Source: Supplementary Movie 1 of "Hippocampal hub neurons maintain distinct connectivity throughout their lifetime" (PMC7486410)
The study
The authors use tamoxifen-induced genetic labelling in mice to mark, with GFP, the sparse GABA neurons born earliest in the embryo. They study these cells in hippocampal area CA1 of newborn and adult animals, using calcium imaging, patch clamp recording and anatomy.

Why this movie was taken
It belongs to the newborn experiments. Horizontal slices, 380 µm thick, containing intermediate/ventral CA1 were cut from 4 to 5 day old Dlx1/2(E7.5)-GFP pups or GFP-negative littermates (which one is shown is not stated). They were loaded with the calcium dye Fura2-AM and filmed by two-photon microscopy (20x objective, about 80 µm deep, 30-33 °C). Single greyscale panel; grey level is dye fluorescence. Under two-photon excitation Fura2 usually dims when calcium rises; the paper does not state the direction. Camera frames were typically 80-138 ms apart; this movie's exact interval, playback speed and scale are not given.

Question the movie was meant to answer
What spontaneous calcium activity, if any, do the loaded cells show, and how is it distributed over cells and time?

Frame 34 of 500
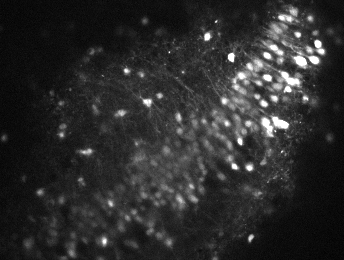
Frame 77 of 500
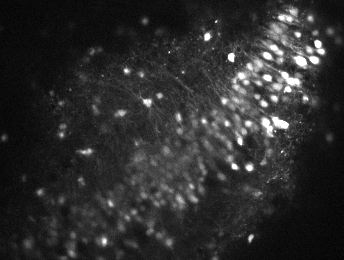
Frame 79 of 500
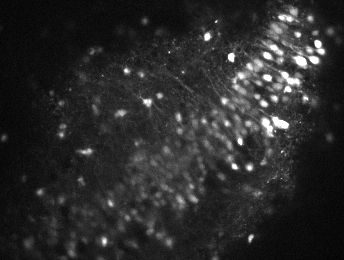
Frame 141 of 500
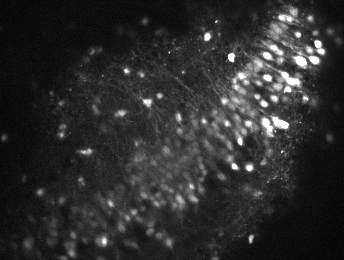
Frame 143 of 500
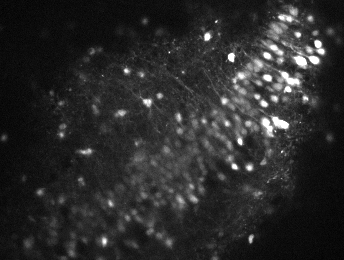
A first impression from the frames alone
The end of the edge neuron's firing may time the next network event, with two clear exceptions. Using the times in the notes, the edge neuron starts to recover at about 50, 117, 170, 229 and 303, and the next band event follows 26 to 32 frames later each time, although the event-to-event intervals range from 45 to 70. In these five cycles longer edge-cell episodes go with longer waits for the next event. The pattern then breaks: the seventh event comes about 10 frames after recovery starts at 373, and the eighth about 61 frames after 398. Inference: the cell's output may hold the network off, or the cell and network may read a shared slow recovery variable. The summary relates rest to the following episode, not episode to the following interval. Seven cycles with two failures make this a lead only. Rest, episode length and interval are also arithmetically linked, so part of the match could be built in.

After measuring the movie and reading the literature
Edge neuron's firing not shown to time bursts
In one newborn mouse hippocampal slice, one neuron fires a long rhythmic train after each network-wide burst; five waits in a row from the end of its train to the next burst were alike, but the other three of eight were not, so the movie does not show that the cell times the bursts.

Two tests that the claim needs cannot be run: changing the cell's train, and following many more cycles. On the seven complete cycles here, the claim that the train's end times the next burst fails.

The slice shows eight band-wide calcium events, likely giant depolarizing potentials. One bright neuron at the deep edge of the band (x249 y167) answers each with a long dim phase carrying a regular sawtooth, most simply rhythmic firing, then brightens until the next event. It falls 1.1-2.0 frames after the band in 8 of 8 events, so it follows rather than leads.

The first reader's numbers hold. Waits from recovery to the next event are 17, 29, 27, 27, 32, 31, 9 and 60 frames: five of eight alike, three not. An automatic rule gives the same values within a frame.

Over seven complete cycles, train length does not predict the interval (r=0.11), and random pairing gives equally regular waits 40% of the time. Simulation shows that a true fixed wait with 8 frames of jitter would be found 84% of the time. Equal trains of 13 frames were followed by waits of 29 and 60. Judged by squared error, a fixed wait predicts worse than the mean interval (16.3 against 12.0).

Some results go the other way. The run of five is tighter than chance (p about 0.01), the tightest among 18 cells, and by absolute error the fixed wait does slightly to clearly better, because it is good in five cycles and far off in two. Intermittent coupling is therefore open, at about one in ten.

Does the cell hold its neighbours off? Their onsets are about as common during the train as after it, but that test would see a halving only a fifth of the time, so it says little. Bursts always come in the cell's rest, but its trains always ended before the shortest interval (43 against 44 frames), which needs no influence.

What stands is the first reader's earlier point that longer rest precedes a longer train (r=0.93, n=7; 0.68 with the eighth, near the movie's end). A refilling resource is inference.

The paper shows that driving early-born GABA cells shifts or locks these events, but plots no spontaneous trains against intervals. Labelled cells did not take this dye, so this cell is probably not one of them. The other movies cannot test it.

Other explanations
1. The cell's output holds the network off and its end releases it. For: 5 of 8 waits at 27-32, tightest of 18 cells. Against: 3 of 8 break it, and equal 13-frame episodes were followed by waits of 29 and 60. Causal test not possible; neighbour-onset test underpowered. About 7%.
2. Cell and network read one slow recovery variable. For: rest predicts next episode; event size relates weakly to episode (r=0.69, p=0.09). Against: neither episode (r=0.11) nor prior rest (r=-0.12) tracks the interval over seven. About 13%.
3. A general property of long-firing cells. x330 y31: episode vs interval r=0.75 over seven, 0.62 without cycle 1, wait CV 0.23-0.27; so this cell relates to the interval better than the edge cell does. x203 y121: 0.44, but 0.01 without cycle 1; wait CV 0.35-0.38. Neither has a tight run of five (SD 6.7, 6.8). Mixed.
4. Imaging artefact (bleaching, saturation, repeated frames, neuropil): not for the onset times. Under 2%.
5. Experimenter's current pulses: paper used 200 ms pulses at 0.1-0.4 Hz; trains here start with irregular network events and last 13-41 frames; no pipette identified. About 3%.

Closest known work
Nearest: PMC7486410 (opened). Same: CA1 newborn slice, one GABA cell and network timing. Differs: driven, identified early-born cells; here spontaneous, unidentified, one cell, no relation over all cycles.
PMC4949683 (opened): CA3 early-born hub neurons; calcium movies with plateau cells (SPAs) and GDPs coexisting in early postnatal slices. Same: long single-cell calcium episodes beside GDPs. Differs: counts and ages, no train-to-next-burst timing in the passages read.
PMC10199616 (opened): interneuron GluK1 receptors keep neonatal burst rate up. Differs: whole population, genetic.
PMC5487389 (opened): GDPs in CA3 end in an afterhyperpolarization. Offers a network recovery process without a timer cell.
PMC5572250 (review, opened): hub interneurons, intrinsic bursting, slow AHP.
Picardo 2011, Bonifazi 2009, Wester and McBain 2016: seen only as references.
Left as new: nothing established; only an untested lead from five cycles of one cell.

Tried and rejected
Rejected: episode as predictor of interval or wait over seven cycles; fixed wait by squared error; event size or prior rest as predictor of interval (r=0.53, p=0.22; r=-0.12); a shared schedule in other long-firing cells. Inconclusive: neighbour onsets during and after trains (underpowered). Went against my reading: run-of-five permutation, bootstrap null p=0.004, tightest of 18 cells, smaller absolute errors for fixed wait. A small event near frame 316, about 17 frames after recovery at 299, left no drop in the edge cell. My first version compared RMSE over 8 waits with RMSE over 7 intervals (13.8 against 10.3) and mislabelled which episodes form the run; both are corrected here.

